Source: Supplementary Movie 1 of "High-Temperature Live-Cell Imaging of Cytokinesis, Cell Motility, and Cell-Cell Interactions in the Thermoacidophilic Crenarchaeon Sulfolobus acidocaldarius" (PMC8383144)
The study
The authors set up a heated chamber and a heated oil-immersion objective to film living cells of the heat- and acid-loving archaeon Sulfolobus acidocaldarius at high resolution, close to its normal growth temperature, and describe how the cells behave.

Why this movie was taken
It is one of two example movies of cytokinesis. Unsynchronised wild-type cells (strain DSM 639) in conditioned Brock's medium lie on an uncoated glass coverslip carrying patches of gelled medium that help them attach. No drug, mutation or fluorescent label is used. Single panel, differential interference contrast (DIC) at 75°C, 100X objective plus 1.5X lens; the bright and dark sides of a cell are DIC shading, not a marker. One frame every 10 s; the printed clock (h:min:s) runs from 00:00:00 to 01:04:10. Scale bar 2 µm.

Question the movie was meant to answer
How do the shape, position and surface attachment of a single cell, and of any cells it produces, change over time around cytokinesis, and how long does cytokinesis take?

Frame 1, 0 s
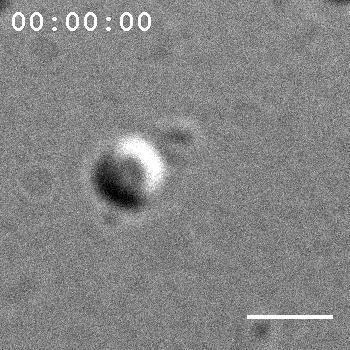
Sulfolobus acidocaldarius is a coccoid archaeon bounded by a single membrane of tetraether lipids, with a protein lattice, the S-layer, outside it and no rigid wall of the bacterial kind. Archaella and several kinds of pili project from its surface; in other work these drive swimming and attachment, but DIC cannot resolve them here. Known work also shows that the cell replicates its chromosome early, spends a long G2 with two copies, then segregates them and divides at mid-cell. Division there uses ESCRT-III relatives: CdvA and CdvB mark the site, the proteasome removes CdvB, and CdvB1 and CdvB2 then constrict the membrane while the ATPase Vps4 (CdvC) disassembles the polymers. The movie asks how this looks from outside in an unperturbed cell at 75°C: how long furrowing takes, and whether mother and daughters keep their grip on the glass.

One isolated cell is now in an undivided state. It is a nearly round coccus about 1.7 µm across with a smooth, unbroken outline, so no furrow has formed. That size would suit a cell late in its cycle, probably G2, but DIC does not show DNA or Cdv proteins. Its sharp focus fits a cell resting on the coverslip, though one frame cannot prove attachment.

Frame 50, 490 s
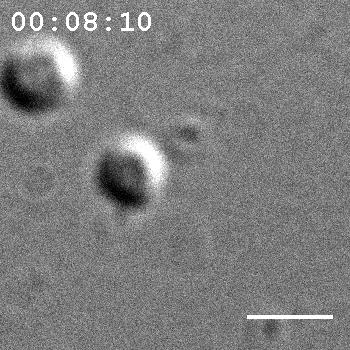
The central cell stays in its pre-division state and keeps its grip on the glass: over eight minutes it remains a round coccus of about 1.7 µm, with no furrow or lasting elongation, and it moves with the particles beside it to within 0.1 µm. That holds even when other cells touch it. A smaller coccus approaches in steps from 2:50, lies against it at 3:20-3:30 with centres 1.4 µm apart, and is 2.7 µm away by 3:40. A larger one touches it at 6:20 and is 3.6 µm away by 6:30. Both contacts are brief and leave the central cell in place, which strengthens the case for attachment, probably through pili or S-layer contact with the surface, neither of which DIC resolves. In other work, retracting adhesion pili drive jerky twitching and short-lived cell-cell contacts in this species (PMC11178785), so these touches could be active, but swimming or convection could also bring cells together.

Other visitors, some blurred because they lie above the focal plane, pass within a frame or two. One coccus of slightly larger size stays near the central cell from 6:30 to 8:10, wandering back and forth by about 1 µm at 3.0-3.6 µm, centre to centre. It is held loosely or nudged about close to the glass, not fixed. Cytokinesis has not visibly begun in either cell, although Cdv proteins could already be assembling unseen.

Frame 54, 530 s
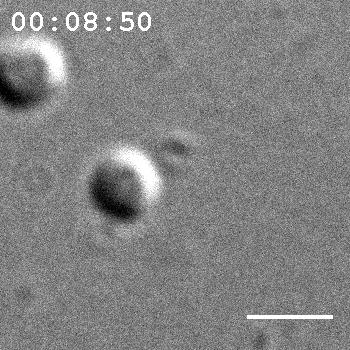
The central cell remains an undivided coccus held to the glass. It stays about 1.7 µm across with no furrow, so any Cdv assembly inside has not yet reshaped the membrane. Its image shifts by about 0.4 µm, but small particles on the coverslip move the same way; once that field drift is removed, the cell's own movement is less than 0.1 µm.

The neighbouring coccus behaves differently, having neither swum off nor become fixed. It first edges about 0.2 µm toward the central cell, then moves back away, ending about 0.4 µm from its starting place once drift is removed. It is probably held loosely, perhaps by a few pili or other filaments, while thermal motion or currents push it about. Gliding or pilus-driven movement cannot be excluded, and it shows no furrow either.

A third cell appears at 8:20 and is gone by 8:30, as an unattached cell would be.

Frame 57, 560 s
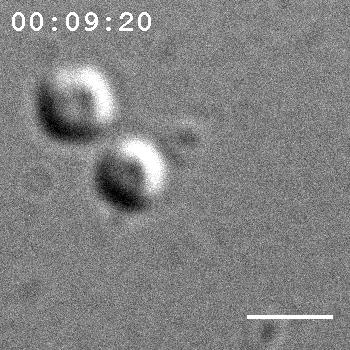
The neighbouring coccus moves back toward the central cell, closing about 1.3 µm in 30 s once field drift is removed. It goes in two quick steps of about 0.8 µm, one in the first 10 s and one in the last, with a shorter one of about 0.25 µm between. The two cells now lie almost edge to edge. This uneven path is far longer than its excursion in the preceding 40 s, so it weakens the idea of a short tether. The cell is more likely on a long, flexible attachment, or barely attached and carried near the surface by thermal motion and currents. Archaellum- or pilus-driven movement remains possible, as does pulling by filaments linking the cells: in other work, retracting adhesion pili move these cells in jumps (PMC11178785). One approach does not establish attraction between them.

The central cell shifts exactly as the particles on the coverslip do, so its grip on the glass is unchanged. It remains a round, unfurrowed coccus. The neighbour, slightly larger, shows no furrow either, so neither has visibly begun cytokinesis.

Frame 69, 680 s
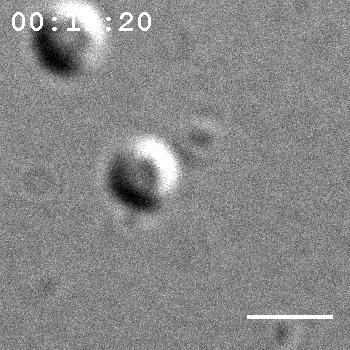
The neighbouring coccus reverses its approach: within the first 20 s it moves about 1.4 µm away from the central cell. It dips back to 3.2 µm once, at 10:10, and otherwise stays about 3.5-3.8 µm away, centre to centre, for the remaining 100 s. The near-contact therefore produced no lasting cell-cell adhesion. The neighbour also returns to roughly the distance from which it set out, and a fully free cell would be unlikely to stop there. That favours a long, flexible tether to the glass, or intermittent sticking, over the barely attached state suggested earlier. Pili could provide such a tether, but active movement or a current could still have driven the quick steps.

The central cell does not follow its departing neighbour. It moves only with the particles on the coverslip, so any link between the cells was weaker than its own attachment. It remains a smooth coccus of about 1.7 µm with no furrow, so at 11:20 visible constriction still has not begun.

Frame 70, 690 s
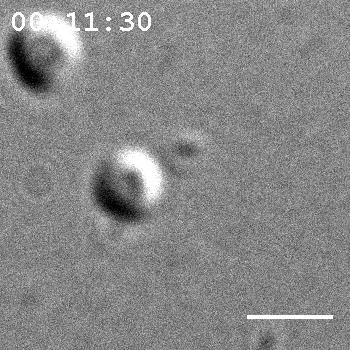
The central cell remains an undivided coccus with its grip on the glass intact. Its image shifts by about 0.45 µm, but the small particles on the coverslip shift almost equally in the same direction, so this is field drift and not movement by the cell. Its diameter is unchanged at about 1.7 µm and its outline still has no furrow. Any division proteins already assembled inside have not begun to constrict the membrane visibly by 11:30.

The neighbouring coccus moves a little farther than the particles do. With drift removed, it slips about 0.25 µm sideways while staying close to 3.6 µm from the central cell, so it is neither approaching again nor escaping. This short step takes back part of its last sideways movement, so the cell is jiggling about one place. That fits a loose, flexible hold on the glass, probably through filaments too thin for DIC to resolve. Thermal motion or a current could supply the push, and active movement is still possible. It shows no clear furrow either.

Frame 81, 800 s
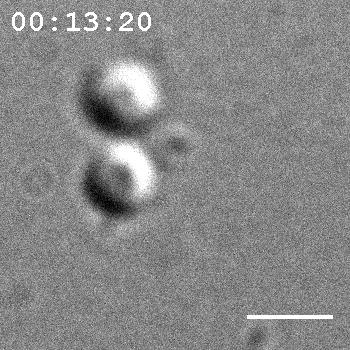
The neighbour's hold gives way, and a cell comes to lie edge to edge with the central cell. The neighbour keeps its place about 3.6 µm away until 13:00, varying by only a few tenths of a micrometre. By 13:10 its place is empty, and only a blurred body shows near the field edge, about 3.6 µm from the central cell and above the focal plane. At 13:20 a coccus of the same size lies against the central cell, with the centres about 1.9 µm apart. The simplest reading is one cell that let go, lifted off the glass and came down again, but replacement by another cell cannot be ruled out. A long rest followed by sudden release fits a few surface contacts, probably pili, failing together. The newcomer's softer outline suggests that it still sits slightly above the focal plane, less closely held to the glass. Currents, archaellum-driven swimming or a pull from linking pili could have brought it.

The pair is not a product of division: the central cell stays fixed relative to the coverslip particles and keeps its full diameter of about 1.7 µm, with no furrow by 13:20.

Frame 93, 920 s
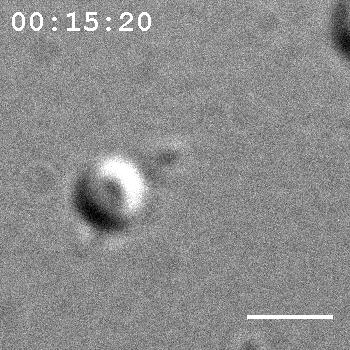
The neighbouring coccus breaks contact again and this time leaves. If it is the same cell throughout, it covers about 3 µm by 13:40, where its blurred outline suggests it has lifted off the glass. It then sharpens as it comes back down and slows until 14:40, when it lies about 6 µm away, centre to centre. After that, only part of a cell shows at the edge of view, in shifting places, so its identity is no longer certain.

Travelling this far weakens the earlier idea of one long tether to the glass. Intermittent sticking, with release, transport by a current or archaella, then brief recapture by surface filaments, now fits better. Neither close contact held the pair together, so stable pilus links are also less likely.

The central cell moves only with the coverslip particles and stays an unfurrowed coccus of about 1.7 µm at 15:20: anchored, with no visible constriction.

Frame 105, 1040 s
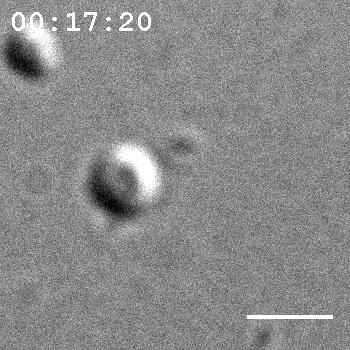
The central cell stays undivided and anchored. At 17:20 it is still a coccus of about 1.7 µm with no furrow or lasting elongation, so any division machinery assembled inside has not yet begun to bend the membrane visibly. Its image moves by about 0.4 µm, but the particle beside it moves equally, so the cell has not slipped on the glass. Its interior looks more uniform at 16:20 but recovers by 16:30, which fits a brief focus change better than a step toward division.

The other cells do not hold on. A stretched, blurred cell passes close by at 16:20 and is gone within 10 s; its shape probably reflects fast movement or defocus. Swimming and convection both remain possible. At 17:20 a cell has just arrived about 3.7 µm from the central one, centre to centre, more sharply outlined and so nearer the glass. It cannot be identified as the earlier neighbour, and one view does not show attachment.

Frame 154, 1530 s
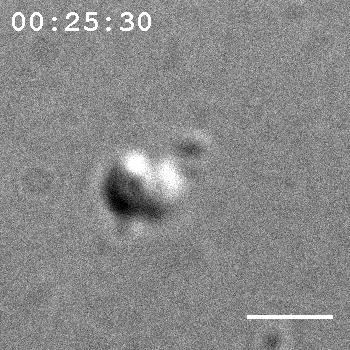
The central cell has entered cytokinesis. It is still an unfurrowed coccus at 24:20, shows a first shallow dent by about 24:50, is clearly notched at 25:00 and two-lobed at 25:10; by 25:30 a deep cleft separates two lobes. Constriction therefore goes from barely visible to deep in roughly 40-50 s. There is no earlier elongation: the long axis begins to grow only as the furrow appears, reaching about 1.9 µm against 1.7 µm before. The cleft shows mainly on one side at first, while the opposite margin stays almost smooth. That could mean that the furrow ingresses unevenly, but DIC shading or a tilted division plane could hide the other side. Known work suggests the proteasome has removed CdvB, freeing CdvB1 and CdvB2 to narrow the membrane neck while Vps4 remodels them; such a fast switch from a long quiet state fits that trigger, although DIC shows none of these proteins. The lobes still look joined, so separation is not established.

Blurred visitors pass now and then in the preceding minutes, one near the cell from 24:00 to 24:20. It did not make this pair, because the two lobes arise from within one outline after it has gone.

The dividing cell keeps its grip on the glass. Once drift is removed, one side extends about 0.3 µm while the other draws in slightly, which fits reshaping around a retained attachment.

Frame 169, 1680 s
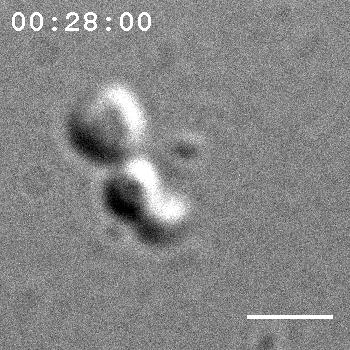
The constricting cell is resolving into two daughters, while one holds its place and the other swings around it. The holding daughter is about 1.4 µm across; the other looks smaller, though overlap, tilt and DIC shading limit that comparison. Between 25:30 and 27:10 the second daughter moves about 0.7 µm, fastest between 26:30 and 26:50, then stays put; the first moves little more than the coverslip particles. The pair's long axis turns by about 30° and grows from roughly 1.9 to 2.3 µm. The mother's grip therefore seems to have passed mainly to one daughter, probably through retained pili or S-layer contacts. The other pivots as if on a narrow, flexible neck, which would fit further CdvB1/CdvB2 narrowing, but DIC cannot tell a thin bridge from two separate cells in contact. Scission is not established.

A larger coccus, about 1.8 µm across and so not a daughter, comes into view at 27:20, about 3.7 µm away. It closes in over 30 s and touches the anchored daughter at 27:50, with centres 1.5 µm apart. By 28:00 it has swung about 50° around her flank, still touching. The pair does not shift, so its hold resists this contact. Whether the visitor swam, drifted or was drawn in by pili is unclear.

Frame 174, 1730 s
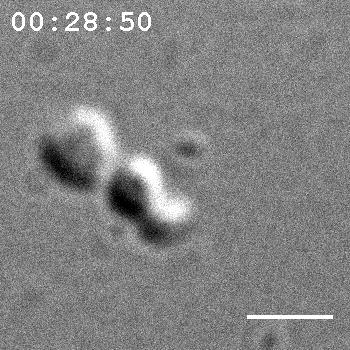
The two daughters stay together and hold fast, with no sign of separating during these 50 s. Their paired outline keeps its length of about 2.3 µm and its orientation, and both shift only with the particle beside them. The daughter that swung earlier has therefore stopped pivoting; either it has its own grip on the glass now, or the join has become stiffer or is simply undisturbed. The cleft looks no deeper, so constriction may be nearly complete, but a thin membrane bridge and two touching cells would still look alike here.

The larger visitor stays near them without sticking firmly. It backs off about 0.4 µm by 28:10, returns to the daughter's edge by 28:20, then works around her flank through about 35°, with the centres 1.6-1.8 µm apart. That path fits a short, flexible hold, possibly pili, on the daughter or the glass, while thermal motion or currents push it. Active movement remains possible. The daughters do not follow, so any link to them is weaker than their anchorage.

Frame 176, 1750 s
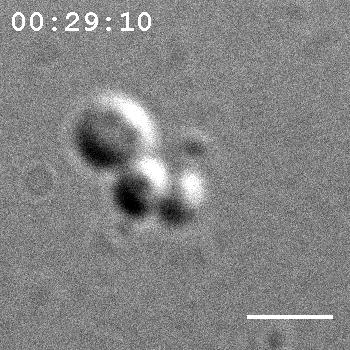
The second daughter swings around her anchored sister again, so the earlier idea that she had gained her own firm grip, or that the join had stiffened, is weakened. She holds still until 29:00. Over the next 10 s she moves about 0.55 µm, drift removed, turning the pair's axis by roughly 30° while the centres stay 1.0-1.1 µm apart. That constant spacing fits a thin, flexible membrane neck, but daughters already cut and held by adhesion or pili could pivot the same way. A clear cleft now divides their outlines where they were continuous, consistent with ESCRT-III constriction being almost or fully complete; the new orientation changes the DIC shading too, so scission remains unproven.

The larger visitor works a further 30° or so around the anchored daughter, first swinging slightly outward, then pressing close against her. It and the pivoting daughter move in different directions in the last step, so a uniform current alone is unlikely. The anchored daughter moves only with the coverslip particles, so she keeps her hold through both disturbances.

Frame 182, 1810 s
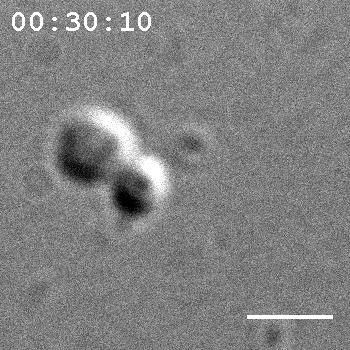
Cytokinesis is now complete: the freely pivoting daughter leaves her sister between 29:10 and 29:20, so no membrane bridge joins them any longer. She clears the neighbourhood within that one interval; the rim of a cell at the field edge at 29:20, about 5 µm off, may be her. She therefore had little grip of her own, and once the link failed swimming or a current could carry her off. Since the first dent appeared at 24:40-25:00, about four and a half minutes passed from furrowing to separation. The membrane may have been cut earlier, since severed daughters could have lingered in contact; ESCRT-III scission itself is not visible.

The anchored daughter stays within about 0.15 µm of her place, drift removed, as a rounded coccus of about 1.4-1.5 µm. Attachment was therefore inherited unequally: one daughter kept the mother's place, and the other was released.

The pair that remains is not two sisters. The larger visitor still touches the anchored daughter, rocking and shifting about 20° around her at a nearly constant centre spacing of 1.4 µm. Contact lasting this long favours adhesion, probably by pili, to her or the nearby glass.

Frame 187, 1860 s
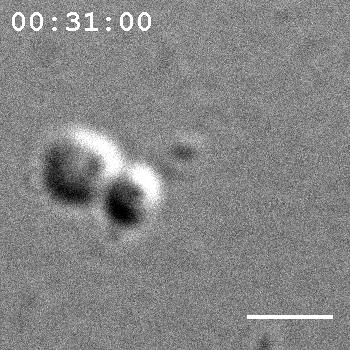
The visitor keeps contact with the anchored daughter but rocks around her flank instead of settling. It first swings about 15° one way over the opening 30 s, then a few degrees back. Between 30:50 and 31:00 it swings back by a further 20-25°, a step of roughly half a micrometre, while the centre spacing stays near 1.4 µm throughout. Reversal at a fixed distance is what a short, flexible adhesive link would allow, probably pili or S-layer contact. Thermal motion or currents could supply the push, but active movement by the visitor cannot be excluded. A link to the glass close beside her would look similar.

The daughter moves only with the coverslip particle, so her anchorage again withstands the visitor's movement. A faint small body at her free edge also keeps its bearing, a hint that she is not being rolled, although it could be debris on the glass. She remains a coccus of about 1.4-1.5 µm with no measurable growth, and no cell that could be her released sister is seen near her.

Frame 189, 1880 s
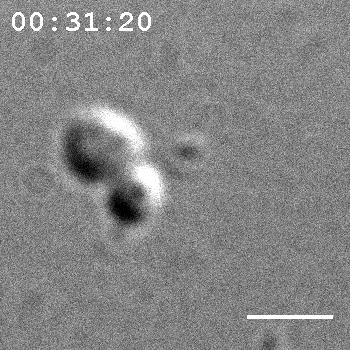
The visitor swings again around the anchored daughter without letting go. It stays almost still until 31:10, then within 10 s moves about 0.6 µm, drift removed, sweeping roughly 25-30° around her flank while the centres stay about 1.4 µm apart. This pause followed by a quick step at constant spacing again fits a short adhesive link that holds the cells together but lets one roll or slip around the other, probably through pili or S-layer contact. A link fixed at one point on the nearby glass becomes less likely, because it would not naturally keep the visitor at one distance from her through such large swings. What drives the step remains unclear.

The daughter moves only with the coverslip particle and keeps her size, so her hold on the glass survives this push too. The two outlines now look merged, but their contact lies across the DIC shading direction, which hides the boundary, so this is not evidence of fusion or a new division.

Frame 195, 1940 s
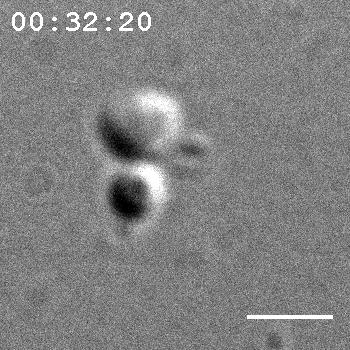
The long contact between the visitor and the anchored daughter breaks, so the adhesion proposed earlier was reversible. Until 31:40 the visitor swings about 20-25° around her flank at its usual 1.3-1.4 µm centre spacing; by 31:50 she is alone. About four minutes of contact thus end within one 10-s interval, as if a few pili or other weak contacts let go together, although a current or the visitor's own swimming could have pulled it off.

A similar large coccus is then about 3.7 µm away. It approaches to about 2 µm by 32:00 and slows against her at 32:10-32:20, with centres 1.5-1.6 µm apart, about 60° farther round her than the place just left. It may be the visitor recaptured, but blurred newcomers had just appeared nearby at 31:40, so another cell may have replaced it. Renewed contact suggests that she, or the nearby glass, is sticky, but does not prove attraction.

The daughter moves only with the coverslip particle, so her own hold outlasts the cell-cell link.

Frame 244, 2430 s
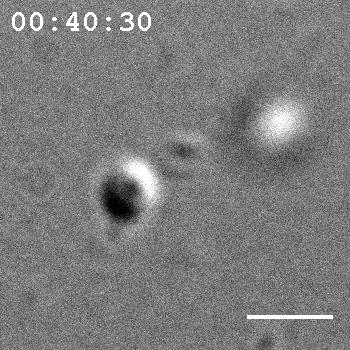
The large coccus lets go again, so its renewed contact was also reversible. It stays against the daughter, with centres 1.5 µm apart, until 32:40, stands 2.1 µm away at 32:50 and has left by 33:00. This contact lasted about 30-40 s, against about four minutes for the first. Part of a cell shows at the edge of view at 33:30-33:40, but it cannot be identified as the same one. No other cell touches her in the remaining seven and a half minutes, which weakens the idea of a persistently sticky spot; the few that come by, such as the blurred cell about 3.2 µm away at 40:30, lie above the focal plane and are probably swimming or drifting past.

The daughter keeps her grip for another eight minutes, moving within about 0.1 µm of the coverslip particles. Inherited attachment has thus lasted some 11 min after separation, with no visible need for a sister or visitor. She stays a small, unfurrowed coccus with no clear growth, as expected so soon after birth in a cycle known to last hours. She has probably begun replicating her chromosome, but DIC cannot show that.

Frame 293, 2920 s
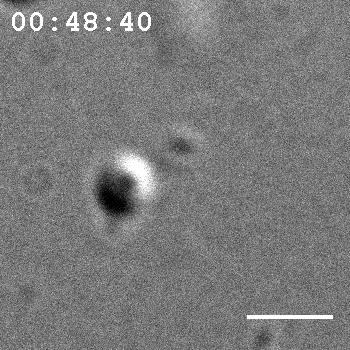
Brief encounters do not dislodge the anchored daughter: she remains a single, unfurrowed coccus holding her place on the glass. At 40:40 a coccus comes close beside her, with centres about 1.7 µm apart, probably the blurred cell of 10 s earlier, and has left by 40:50. At 45:10-45:30 another passes around her: it overlaps her edge while blurred, so it is above the focal plane, and 10 s later it is in focus 2.2 µm away. Neither stays for more than one or two frames, far shorter than the earlier four-minute contact, so she does not simply capture every cell that meets her.

From 40:30 to 48:40 she follows the coverslip particles to within about 0.1 µm, so the attachment she kept at division has now lasted more than 19 min after her sister left. The small body at her edge also keeps its bearing, which fits a cell that is not rolling, and suggests more than one contact point or a broad one, probably pili or S-layer, unless that body is debris on the glass.

Her size is unchanged within measurement error. In other work this species takes about three hours or more to double, so 19 min of growth would widen her by only a few per cent, too little to detect here. Biosynthesis and chromosome replication could therefore be under way unseen.

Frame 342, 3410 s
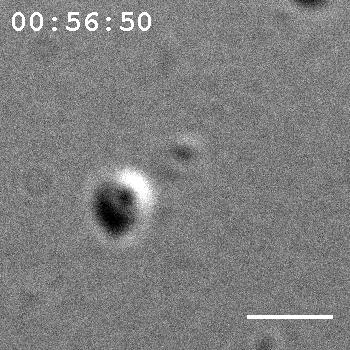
The anchored daughter keeps her hold more than 27 min after her sister left, but it is not perfectly rigid. With drift removed, she slips about 0.2 µm along the glass, mostly between 48:40 and 51:20 with the clearest step at 49:50-50:10, and then stays nearly still until 56:50. So small a step that ends by itself fits rearranged surface contacts, such as a few pili or S-layer contacts releasing or tightening, better than crawling. A slight roll or settling is also possible.

She shifts toward the small body at her edge, which keeps its place relative to the coverslip particle until her outline covers or merges with it. That body is therefore more likely on the glass than part of her, which weakens its earlier use as evidence against rolling.

Her outline now comes to a blunt point where it meets that body, so she looks slightly more ovoid, but overlap explains this without a change of cell shape. A darker interior spot, on the side away from the body, is sharper than before but not new; small focus changes could alter its sharpness. No furrow or clear growth is seen, and no visitor touches her.

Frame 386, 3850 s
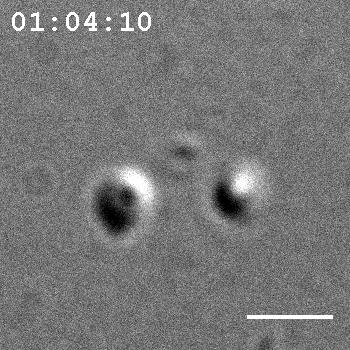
The anchored daughter still holds her place at the end of the movie, almost 35 min after her sister left, while a newcomer has come to a looser hold beside her. She stays within about 0.1 µm of her position relative to the coverslip particle, so her earlier 0.2 µm slip did not lead to crawling or release. She remains unfurrowed with no clear growth over these seven minutes. Her dark interior spot stays in the same place on the side away from the small body; it could be a denser region or an optical effect within a rounded cell, and DIC cannot tell which.

The newcomer, about 15% narrower than she is, arrives between 59:50 and 1:00:00 and stays for the remaining 4 min 10 s. It shifts back and forth by up to about 0.4 µm in 10 s, 2.6-3.0 µm from her centre to centre, and its shading changes as if it rocks. That fits a short, flexible attachment to the glass, probably by pili, with thermal motion or currents pushing it. A blurred cell passing above the pair at 1:03:40 dislodges neither. The newcomer's small size would suit a recently born cell, even the returning sister, but nothing identifies it.

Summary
Sulfolobus acidocaldarius divides by constricting its membrane at mid-cell; other work assigns this to ESCRT-III relatives (CdvB1/CdvB2) and Vps4, all invisible in DIC. From 0:00 to 24:20 the mother remains an unfurrowed coccus of about 1.7 µm. She moves with the particles on the coverslip to within 0.1 µm, so she is anchored, probably by pili or S-layer contacts, even when other cells touch her briefly (3:20-3:30, 6:20, 13:20). A dent appears by about 24:50, two lobes by 25:10 and a deep cleft by 25:30. Two daughters resolve, and one pivots around her anchored sister (about 1.4-1.5 µm) until she leaves between 29:10 and 29:20. A larger, unrelated cell arrives at 27:20, touches the anchored daughter from 27:50 and rocks around her until it detaches between 31:40 and 31:50. A similar cell makes a second contact at 32:10-32:40, and brief encounters follow at 40:40 and 45:20. The anchored daughter holds on until 1:04:10, slipping only about 0.2 µm, with no furrow and no change in width beyond a few per cent.

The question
The movie answers most of it. Shape, position and attachment are clear: a round, anchored mother becomes a two-lobed pair without prior elongation. One daughter keeps the mother's place to the end, while the other swings and is released. From first visible furrow (24:40-25:00) to separation (29:10-29:20) takes about four and a half minutes. The moment of membrane scission is not resolved, because a thin bridge and touching daughters look alike. Attachment is inferred from lack of movement relative to particles. One division cannot show how typical this is: in the companion movie of the same strain a furrow also appears suddenly, between two frames 10 s apart, but the pair stays together for about nine and a half minutes, and both daughters are still near the glass when they part.

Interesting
First, attachment is inherited unequally here. The mother's adhesive contacts may cluster on one side, or the cleavage plane may happen to leave them with one daughter. The outcome is clear, its cause unknown, and the companion division does not show the same sudden loss of one daughter. Labelling pili or S-layer, scoring many divisions and testing pilus mutants would help.

Second, constriction looks two-phased: a deep cleft within about 50 s, then about 4 min as a hinged pair. This could mean fast furrowing followed by slow scission, or early scission with lingering adhesion. The twofold difference in pairing time between the two movies would suit variable adhesion, but does not exclude variable scission. The cleft also shows first on one side, which may be uneven ingression or only DIC shading. A membrane dye at 75°C, with photobleaching of one daughter, would test continuity.

Third, the visitor pivots around the anchored daughter for about four minutes, mostly at nearly constant spacing, then lets go within 10 s. A few reversible pilus links could explain this: retracting adhesion pili drive twitching and cell-cell contacts in this species (PMC11178785). A sticky patch of glass remains possible. I am confident of the contact, less so of adhesion. Adhesion-pilus mutants, optical tweezers and faster imaging could distinguish these.

